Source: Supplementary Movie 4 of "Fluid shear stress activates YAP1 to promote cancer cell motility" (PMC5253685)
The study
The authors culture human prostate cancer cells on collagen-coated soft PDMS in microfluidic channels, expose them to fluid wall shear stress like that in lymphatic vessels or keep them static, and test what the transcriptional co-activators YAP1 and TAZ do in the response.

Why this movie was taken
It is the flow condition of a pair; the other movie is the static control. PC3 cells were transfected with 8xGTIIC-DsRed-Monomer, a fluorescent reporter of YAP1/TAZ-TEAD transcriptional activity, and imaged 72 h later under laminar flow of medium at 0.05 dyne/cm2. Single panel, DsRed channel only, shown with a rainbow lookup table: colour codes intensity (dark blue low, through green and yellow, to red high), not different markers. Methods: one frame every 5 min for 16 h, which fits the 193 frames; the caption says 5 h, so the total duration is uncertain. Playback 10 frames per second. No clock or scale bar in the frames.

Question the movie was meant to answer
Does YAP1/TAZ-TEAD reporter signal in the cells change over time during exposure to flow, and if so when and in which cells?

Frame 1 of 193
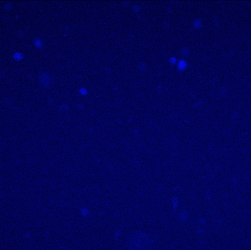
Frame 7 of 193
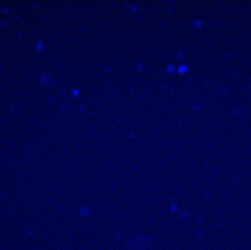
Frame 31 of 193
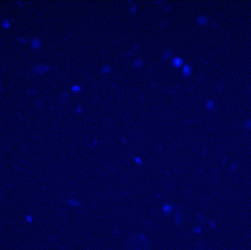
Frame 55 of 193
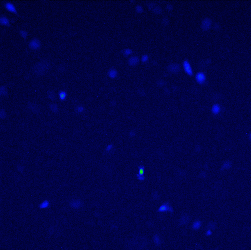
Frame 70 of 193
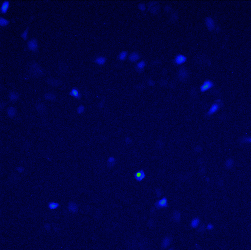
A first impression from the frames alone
Touching neighbours swap rank: the dimmer cell becomes one of the strongest reporters while the initial leader lags. Seen: the smaller member starts clearly dimmer, matches its partner around frame 55, and by frames 136-193 far outshines it with a larger bright area. The initial leader rises only modestly. Both share the same flow, substrate, illumination and medium, and start almost in contact. Inference: a fixed plasmid dose with constant promoter activity would not readily produce a crossing. The cells more likely differ in when or how strongly TEAD output changed, or in DsRed loss. Later transfection onset or cell-cycle stage in the dim member remains possible. The notes describe the pieces but not the rank reversal, which is a better within-field test than population fold change.

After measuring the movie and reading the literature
Dim neighbour overtakes; such reversals are not flow-specific
In one touching pair of cancer cells under flow, the dimmer cell really does overtake the brighter one, because its fluorescence builds up faster; a few cells in the same field and in the no-flow control also change rank, so this is not by itself evidence of a response to flow.

First, what is missing. No constitutive co-reporter exists in this movie, so no rate can be assigned to TEAD activity, and one test came out against my first account: strictly constant rates do not give the observed crossing time.

The observation itself stands, for one pair in one movie. Two prostate cancer cells carrying a DsRed reporter of YAP1/TAZ-TEAD transcription lie almost in contact under flow. After inverting the colour table I followed both through 193 of 193 frames; steps never exceeded 2.2 px and separation never fell below 9.5 px, and views through the contact show two continuous bodies. Totals went from 1865 against 793 to 5414 against 7800. Every measure crosses once: frames 52-56 by fixed aperture, 59 by segmentation, 61 by joint Gaussian fit. The colours exaggerate it: the end ratio is 1.4-1.7, and the leader also nearly triples.

Does a crossing speak against constant promoter activity? Mostly not. DsRed brightness is a stock (persistence over hours is assumed, not measured here). Over frames 1-30 the dim cell was already gaining 1.7-2.1 times as fast by three measures, and each extrapolation crosses well before the movie ends, at frame 74, 87 or 98. Yet all three are later than observed, with intervals that exclude it, and in the first 15 frames alone the advantage is weak. By aperture and segmentation the dim cell's gain then rose 1.3-1.5-fold after frame 20 while the leader's did not; Gaussian blocks show both rising. So the first reader is partly right that the cells' rates changed differently, but the crossing is not proof of it, and the leader's own doubling after about frame 120 runs the other way.

Is it special to flow? Reversals also occur without it. Using only tracks free of merges, 10 of 36 flow pairs and 5 of 15 static pairs change rank, but only 3 and 1 do so by 1.3-fold at both ends. Strong reversals are thus uncommon in both, and these numbers cannot compare the conditions. On clean flow tracks, starting level correlates with early rate (0.67, n 9), which weakens any claim that crossings are routine.

The source paper shows stills and endpoint images (Figs 3d, 5b) and no single-cell reporter traces in what I read. The nearest opened paper, PMC8257781, documents wide copy-number variation after plasmid transfection, a sufficient class of cause. What is seen is a genuine rank reversal; what sets each cell's rate is untested.

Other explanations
1. A cell-specific change in TEAD output is needed for the overtaking (first reader), about 22%. For: B's rate rises about 1.3-1.5-fold after frame 20 while A's does not in two of three measures, and observed crossing precedes the constant-rate prediction. Against: frames 1-30 already predict a crossing before the end; the largest change in A (slope 15 to 30 after about frame 120) is in the opposite direction. Cause untested: a rate rise is not necessarily TEAD.
2. Later expression onset in B after transfection: compatible with both of the above. Back-extrapolated zero is near frame -9 (B) and -78 (A); suggestive only, since rates are not constant.
3. Tracking swap, <1%: steps at most 2.2 px, separation at least 9.5 px.
4. Shading, focus, spill, about 2%: backgrounds within 2 units, focus proxies alike, exclusive apertures and joint fits agree.
5. LUT illusion, about 2%: exaggerates the end ratio, does not create the crossing.
6. Bleaching or faster DsRed loss in A, about 3%: A never declines and later speeds up; not separable from low synthesis.

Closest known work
Nearest opened: PMC8257781 (passages): transient plasmid transfection gives wide copy-number distributions and high expression heterogeneity; open-loop expression is proportional to copy number. Same: a sufficient class of cause for unequal rates. Differs: no TEAD reporter or crossing in the passages read.
PMC6288153 (passages): single-cell time-lapse after mRNA transfection, large cell-to-cell variability in kinetic parameters. Differs: mRNA, no TEAD promoter.
PMC5253685 (source, opened): population rise under flow only.
Abstracts only: PMC8767199, PMC12293108 (live YAP/TEAD proteins), PMC3962409 (slow flow and TAZ in stem cells).
Left as new: only the description of this one pair's crossing; no searched paper reports rank reversal of TEAD-reporter cells.

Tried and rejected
Tracking swap, LUT, threshold, shading and focus: rejected as causes of the crossing. Duplicate frames: none. My own first claim that strictly constant rates explain the timing: rejected. My first field-wide counts (58 of 136 flow, 12 of 36 static) included tracks with merge/split jumps; on clean tracks they are 10 of 36 and 5 of 15, strong 3 and 1. Neighbour-contact effect: not testable (9 near pairs, 2 reversed, flow; 3 near, 2 reversed, static). Other limits: 9 and 6 clean tracks; pairs share cells and are not independent; display scaling may differ between movies, so levels were not compared.

